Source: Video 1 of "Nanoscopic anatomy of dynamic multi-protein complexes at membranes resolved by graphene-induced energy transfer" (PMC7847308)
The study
The authors reconstitute purified yeast vacuole tethering proteins on artificial lipid layers on glass or graphene, and measure how the proteins are arranged and move. Ypt7 is a Rab7-like GTPase; HOPS is a tethering complex that binds it.

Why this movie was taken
It is a fluorescence recovery after photobleaching (FRAP) test of lateral mobility. There are no cells. Prenylated, GTP-loaded Ypt7 fused to mNeonGreen is anchored in a lipid bilayer on glass; brightness (greyscale) reports mNeon-Ypt7. In the methods, a region of 7.5 µm radius is illuminated with a 405 nm laser for 8.2 s, then followed for 72 s at 1.8 s per image on a confocal microscope at room temperature. Single panel; the printed clock runs from 0 to 80.556 s. Scale bar 10 µm. The caption names mNeon-Ypt7-GTP without added partner; a companion movie has HOPS added. The frames carry no condition label, so it is not certain which of the two this file shows.

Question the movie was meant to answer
How is the membrane-anchored mNeon-Ypt7 distributed, and does fluorescence in the bleached region change over time?

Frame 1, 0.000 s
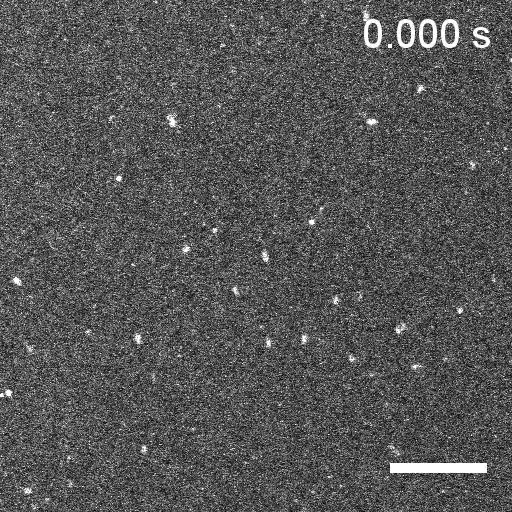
The system is a yeast vacuole surface stripped to its essentials: a fluid lipid bilayer on glass, carrying the Rab7-like GTPase Ypt7 fused to mNeonGreen. Prenyl lipids on Ypt7's C-terminal tail insert into the bilayer, and bound GTP holds the protein in its active form, the one HOPS recognises. On the vacuole, HOPS binds Ypt7 on apposed membranes and tethers them before SNARE-driven fusion. How freely Ypt7 moves in the membrane plane affects how readily it can meet and gather around such partners. Bleaching a 7.5 µm-radius disc will test this: mobile Ypt7 from the surroundings should refill it, while immobile protein should leave it dark.

At this moment mNeon-Ypt7 appears to be spread over the membrane at a low, fairly even level, with a few dozen brighter puncta scattered through it and no bleached disc yet. Much of the grain is detector noise, so how much of the even signal is really Ypt7 will become clear only if bleaching removes it. The puncta hold locally concentrated mNeon-Ypt7, possibly in attached, unspread vesicles or protein aggregates. HOPS-driven clusters are less likely: the companion movie captioned with HOPS shows a dense pattern of small fixed spots instead of these sparse, large bodies. One frame cannot say whether either population moves.

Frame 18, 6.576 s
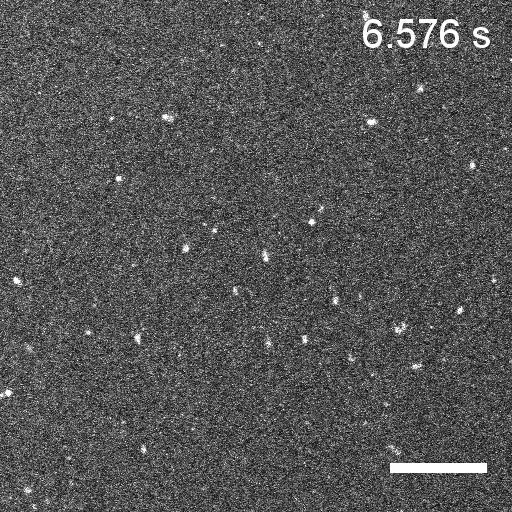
The membrane is still in its pre-bleach state: mNeon-Ypt7 keeps the same low, even background with no darkened disc, so these 6.6 s serve as the baseline for later recovery. Steady brightness cannot show whether the spread-out Ypt7 is mobile, because molecules trading places in an even layer leave no trace.

The puncta are more informative. Nearly all hold their positions, although in other supported bilayers a freely diffusing lipid-anchored protein would typically wander several micrometres in this time. They are therefore probably pinned to the glass or to bilayer defects, as stuck vesicles or aggregates would be, and HOPS-linked clusters remain possible. One bright punctum instead shifts back and forth by roughly half a micrometre and changes outline without leaving its site. That suggests a loosely attached body, perhaps a vesicle held at one point and jostled by thermal motion. Fainter puncta vary in brightness, but no more than the noise allows.

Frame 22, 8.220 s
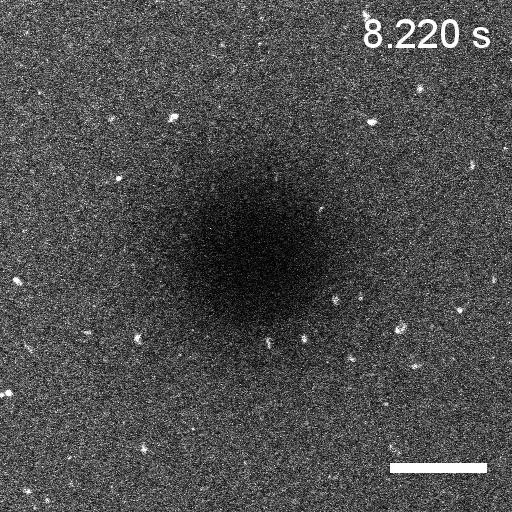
The 405 nm laser has now destroyed the mNeonGreen on Ypt7 in a disc of membrane. The protein itself presumably stays in the bilayer, but dark. The even signal falls by about 80% at the disc's centre, which settles the earlier doubt: most of it was spread-out mNeon-Ypt7 rather than detector background.

The two populations mark the disc's edge differently. About five bright puncta within roughly 7 µm of the centre have vanished, their fluorophores bleached in place, while puncta only 8.6-10 µm out keep their full brightness. The even layer around those survivors has nevertheless lost 30-45% of its signal, and its dimming fades out only beyond about 15 µm. Light that spared the puncta cannot have bleached the layer beside them, so bleached Ypt7 was already diffusing out, and bright Ypt7 in, during illumination. The companion movie with HOPS supports this: the same bleach leaves a sharp edge at about 7.5 µm there, so scattered light is not what softens it here. A halo this wide fits Ypt7 diffusing at 3-4 µm²/s through a bleach of about 8 s, the length given in the methods; the printed clock, which advances by only one 1.6 s step, apparently leaves that time out.

Outside the disc, most puncta remain in place, and the loosely held one has shifted about half a micrometre again.

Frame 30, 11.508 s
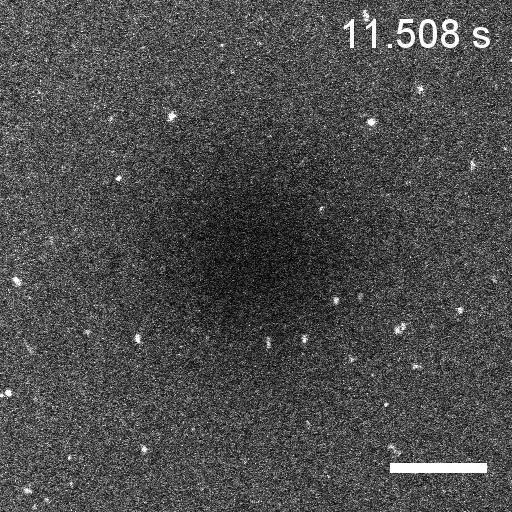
The spread-out mNeon-Ypt7 is now clearly mixing across the membrane: unbleached molecules wander into the disc while bleached ones wander out. In 3.3 s the nearly black centre doubles in brightness to dark grey, about 43% of its original level, and the dark patch becomes shallower, wider and softer-edged. That combination supports lateral diffusion, since exchange with protein in solution, or mNeonGreen recovering from a reversible dark state, would brighten the disc without widening it. Refilling this fast over a 7.5 µm radius suggests a diffusion coefficient of roughly 3-4 µm²/s, similar to the 2-3 µm²/s measured for a lipophilic dye in another supported bilayer (PMC4704007).

The puncta bleached inside the disc have not reappeared. Their fluorophores have therefore not recovered, and few mobile Ypt7 molecules have joined these sites. Surviving puncta outside mostly hold position, so they still look like a separate, trapped pool. In the companion movie with HOPS the disc barely fills in the same 3.3 s and keeps its sharp edge, so this early recovery is what Ypt7 free of HOPS should show. It does not rule out a slower fraction.

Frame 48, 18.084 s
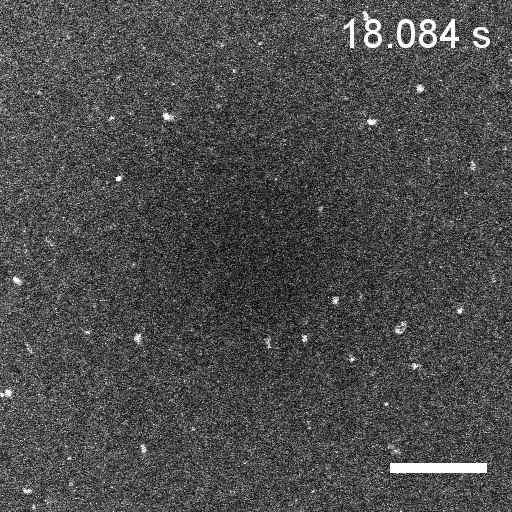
Lateral diffusion keeps evening out mNeon-Ypt7. Over these 6.6 s the dark core lightens step by step, from about 43% to 62% of its original brightness, into a broad dip with no traceable edge, although its centre is still dimmer than the distant membrane. The visible change is becoming subtler, as diffusion predicts: as the gradient flattens, fewer bright molecules enter on balance. A slower Ypt7 fraction could also leave a lingering dip, so the remaining deficit is not yet evidence of immobile protein.

The puncta remain a separate pool. Those bleached near the centre have not clearly returned. A faint spot just outside the disc's rim, about 8.6 µm from the centre, was there before bleaching and keeps its brightness; it is a survivor and not a refilling site. One larger surviving body holds an open crescent outline about 1.5 µm across, with a darker gap between its two lobes. A closed vesicle is possible, but a curled membrane tubule, fold or aggregate fits the open outline at least as well. The loosely held body still jiggles by about half a micrometre around its site.

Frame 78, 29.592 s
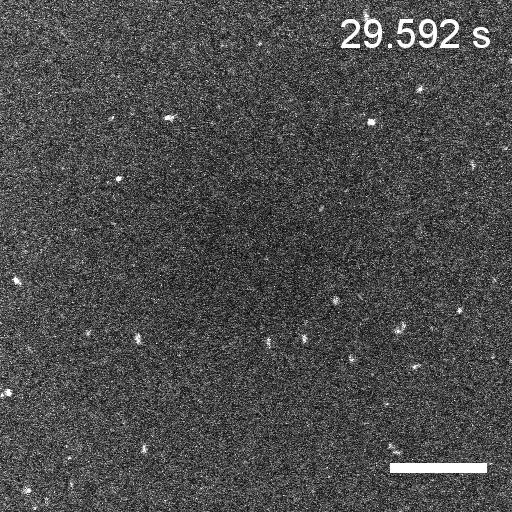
The spread-out mNeon-Ypt7 keeps mixing, but more slowly. Over these 11.5 s the centre brightens from about 62% to 73% of its original level, and its deficit against the surrounding membrane roughly halves, from a third to under a fifth. At 3-4 µm²/s a molecule typically travels about 17 µm in the 21 s since bleaching ended, so bleached Ypt7 is now diluted over an area several times larger than the original disc, and the dip fades into its surroundings. A single mobile population would still leave the centre about 18% dimmer at this point, which is what is seen. The slow tail therefore does not require immobile Ypt7, though a small fixed fraction could hide in it.

The trapped pool shows little exchange with this layer: most bright puncta bleached near the centre stay missing, and any return at the most central site is still close to noise. The surviving spot at the rim holds its site and brightness. The crescent-shaped body keeps its two lobes and open gap; differences between single frames are no larger than noise gives in other pinned puncta, so it looks rigid. The loosely held body keeps jiggling without escaping.

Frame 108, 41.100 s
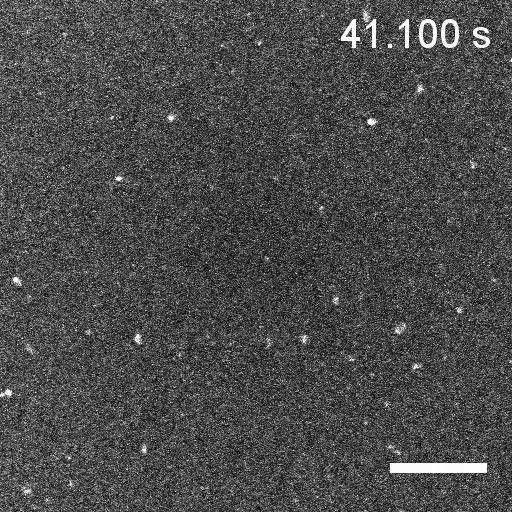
Diffusion has little gradient left to work on, so the spread-out mNeon-Ypt7 gains only about 3% of its original brightness at the centre over these 11.5 s. A faint, very broad dip still marks the bleached area. Mobile Ypt7 probably keeps exchanging, but bright molecules now replace other bright ones almost as often as dark ones. The remaining deficit still cannot separate slow final mixing from a small fixed fraction.

The puncta remain pinned, but one bleached site is now regaining Ypt7. A faint spot has emerged where a bright punctum near the disc's centre was bleached. It was fully dark after the bleach, so this is slow refilling and not residual fluorescence, and it has reached very roughly a sixth of the original. The other four bright puncta bleached in the disc show no return, so trapped bodies differ in how well they communicate with the fluid layer. The crescent-shaped body keeps its outline, as a rigid structure would. The loosely held body turns and changes shape without leaving its site, so its attachment holds.

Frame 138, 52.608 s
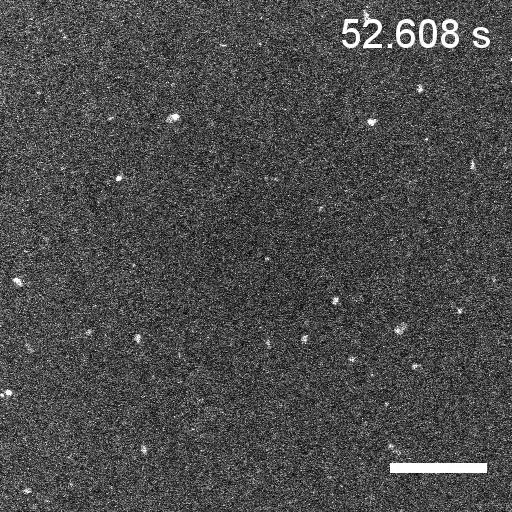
The spread-out mNeon-Ypt7 shows little further recovery over these 11.5 s: the bleached area keeps a faint, broad dip, with its centre about 11-12% below the distant membrane. That is still close to free diffusion. At 3-4 µm²/s, the central deficit should shrink by only a few percent of the layer's brightness in this interval, less than the noise can show by eye. A small immobile fraction remains possible. Uneven illumination can explain only a little of the dip, because the membrane was even to within about 3% before bleaching.

The spot near the disc's centre persists at its site and continues to gain Ypt7 slowly, to roughly a fifth of what was bleached there. Its refilling takes tens of seconds, while the layer around it recovered mostly within ten, so Ypt7 enters this body slowly or binds there rarely. The spot at the rim, which survived the bleach, does not change.

The loosely held body alternates between compact and stretched outlines and now has a bright lobe with a dimmer flank, spanning a little over 1 µm. It stays at its site, so it is probably a tethered vesicle or small cluster turning in thermal motion. Its shape changes need no growth or fusion.

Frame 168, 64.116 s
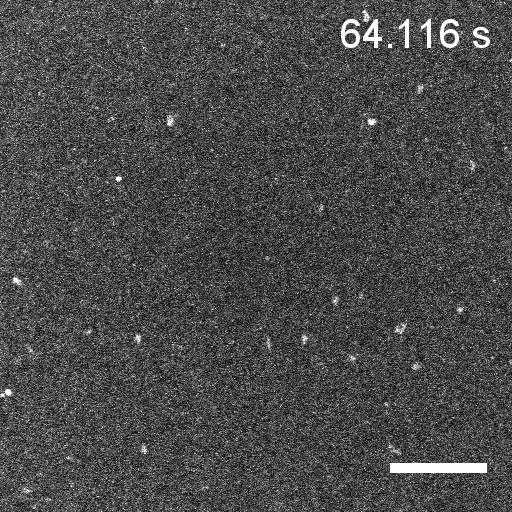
The spread-out mNeon-Ypt7 has settled into a shallow plateau, with no visible recovery beyond the noise over these 11.5 s. A very faint, broad dip still marks the bleached area, its centre about 10% dimmer than membrane 20 µm away. About 56 s after bleaching, one freely diffusing population moving as fast as the early refilling (3-4 µm²/s) would leave only about 5-7%. The excess is small but suggests that a few percent of the layer is fixed or much slower, probably under a tenth. Non-uniform bleaching by the imaging light could account for part of it.

The faint central spot stays put at about a quarter of its original brightness, so its refilling has nearly stopped. The loosely held body repeatedly reorients, ending upright and about half a micrometre from its earlier position. Its brightness rises and falls with these changes, probably as it turns or moves through the focal plane, so its dimmer final appearance need not mean that it lost Ypt7. The neighbouring compact punctum barely moves, which points to local differences in attachment rather than stage drift.

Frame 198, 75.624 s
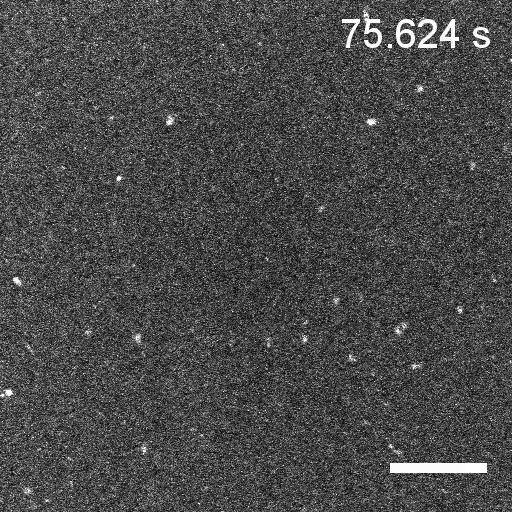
The spread-out mNeon-Ypt7 shows no visible net change over these 11.5 s. The bleached area remains a very faint broad dip, and free diffusion at the assumed rate would now refill the centre by only 1-2% of the layer's brightness. The layer's return from near-black to about nine tenths of the surrounding brightness means that most of this Ypt7 is mobile. In the companion movie with HOPS, the disc stays sharp-edged and refills only to about 60% of its surroundings. HOPS there holds much of the Ypt7 in place, so the free mixing seen here fits a membrane without HOPS, as the caption says.

Most of the pinned pool exchanges little: four bleached sites remain dark, and the one partly refilled spot near the centre brightens no further. The loosely held body swings up and back by about half a micrometre, turning between compact and elongated forms, and becomes bright again along the way. This reversible brightening supports motion, rather than lost Ypt7, as the cause of its earlier dimming. The crescent-shaped body keeps its lobes and gap at the same site, so a rigid tubule, fold or cluster remains more likely than a flexible vesicle.

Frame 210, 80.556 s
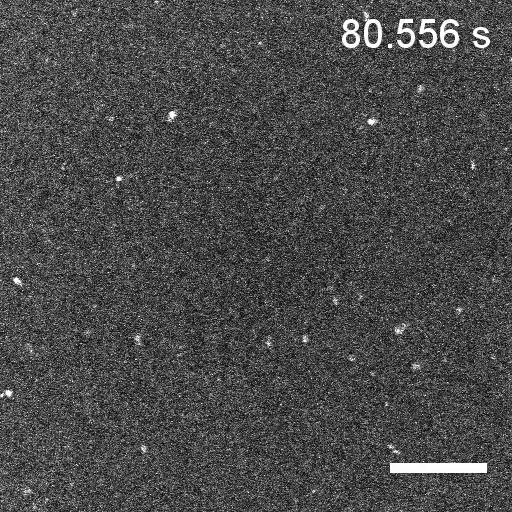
The spread-out mNeon-Ypt7 shows no further visible recovery in these last 4.9 s, as expected when free diffusion would add less than 1% at the centre. About 72 s after bleaching, the centre remains roughly 9% dimmer than the distant membrane, where incomplete mixing of one fast population would leave about 3-6%. Most of the dip is therefore unfinished dilution, with a small fixed or slow fraction probably adding to it.

The pinned pool keeps its sites. The central spot stays faint, near a fifth of its original brightness, and the surviving spot at the disc's rim persists, slightly dimmer than before bleaching, like most other survivors. The loosely held body stretches, rounds up and ends about half a micrometre away, still bright. The crescent-shaped body holds its open outline.

Overall, the movie shows a mostly mobile Ypt7 layer beside trapped bodies, most of which exchange little or nothing with it. The contrast with the companion recording, where HOPS leaves a lasting sharp-edged disc, indicates that HOPS is absent here.

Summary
This reconstituted membrane isolates one step of vacuole tethering: how the Rab GTPase Ypt7 travels to meet its partners. Prenyl lipids hold mNeon-Ypt7 in a glass-supported bilayer, where fluidity should allow it to move sideways. Before bleaching (0-6.6 s), the protein forms a low, even layer with scattered bright puncta.

By 8.2 s, the laser has removed about 80% of the layer's signal at the disc's centre and bleached about five bright puncta. The layer is dimmed well beyond the disc, even beside puncta that kept full brightness, so Ypt7 was already exchanging during the bleach. The dark patch then fills and widens together: its centre reaches about 43% of the original by 11.5 s, 62% by 18.1 s and 73% by 29.6 s. As the gradient flattens, net exchange slows, and from about 41 s changes are close to noise. The centre ends near 79% of its original brightness, about 9% below the distant membrane.

The puncta behave as a separate, trapped pool. Four bleached ones stay missing and one slowly regains about a quarter of its brightness, while survivors hold their sites and one wobbles around its attachment.

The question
The movie answers this clearly for recovery. mNeon-Ypt7 is distributed as an even layer with pinned puncta (0 s). The bleached layer recovers from near-black (8.2 s) to a shallow dip (29.6 s) and a plateau (64.1-80.6 s), so most spread-out Ypt7 is mobile, at roughly 3-4 µm²/s. A single population that fast would leave a slightly shallower final dip, so perhaps 5-8% of the layer is fixed or slow; uneven bleaching by the imaging light makes that figure uncertain.

The movie carries no condition label, but the companion captioned with HOPS behaves very differently: its disc keeps a sharp edge and refills only to about 60% of its surroundings. This file therefore fits Ypt7 without HOPS, and the pair indicates that HOPS immobilises much of the Ypt7. It is one recording of each.

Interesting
1. Pinned puncta differ in their exchange with the fluid layer. Four stay dark for 72 s, while one near the disc's centre goes fully dark and then refills to about a quarter over roughly 45 s. The dark ones could be attached vesicles not continuous with the bilayer, or aggregates; the refilling one may be joined to it by a narrow neck, or slowly bind Ypt7. The difference is clear, its cause is a guess. A second lipid dye and bleaching of single puncta would test continuity.

2. One body shifts by about half a micrometre between images and changes outline without leaving its site, while its neighbours move by only a few hundredths of a micrometre. It explores its whole range within one image interval, as a body on a short flexible attachment would. Faster tracking and a lumen dye could distinguish a vesicle from a wobbling cluster. A second body keeps a fixed, open crescent shape about 1.5 µm across, more like a curled tubule, fold or aggregate than a flexible vesicle.

3. Surviving puncta outside the disc lose about 20% of their brightness by the end, without growing wider and with no sudden loss at the bleach. Imaging light probably bleaches trapped Ypt7 that is not replenished; the unchanged width argues against focus drift, though slow Ypt7 loss could look similar. Puncta intensities at different laser doses would separate these.

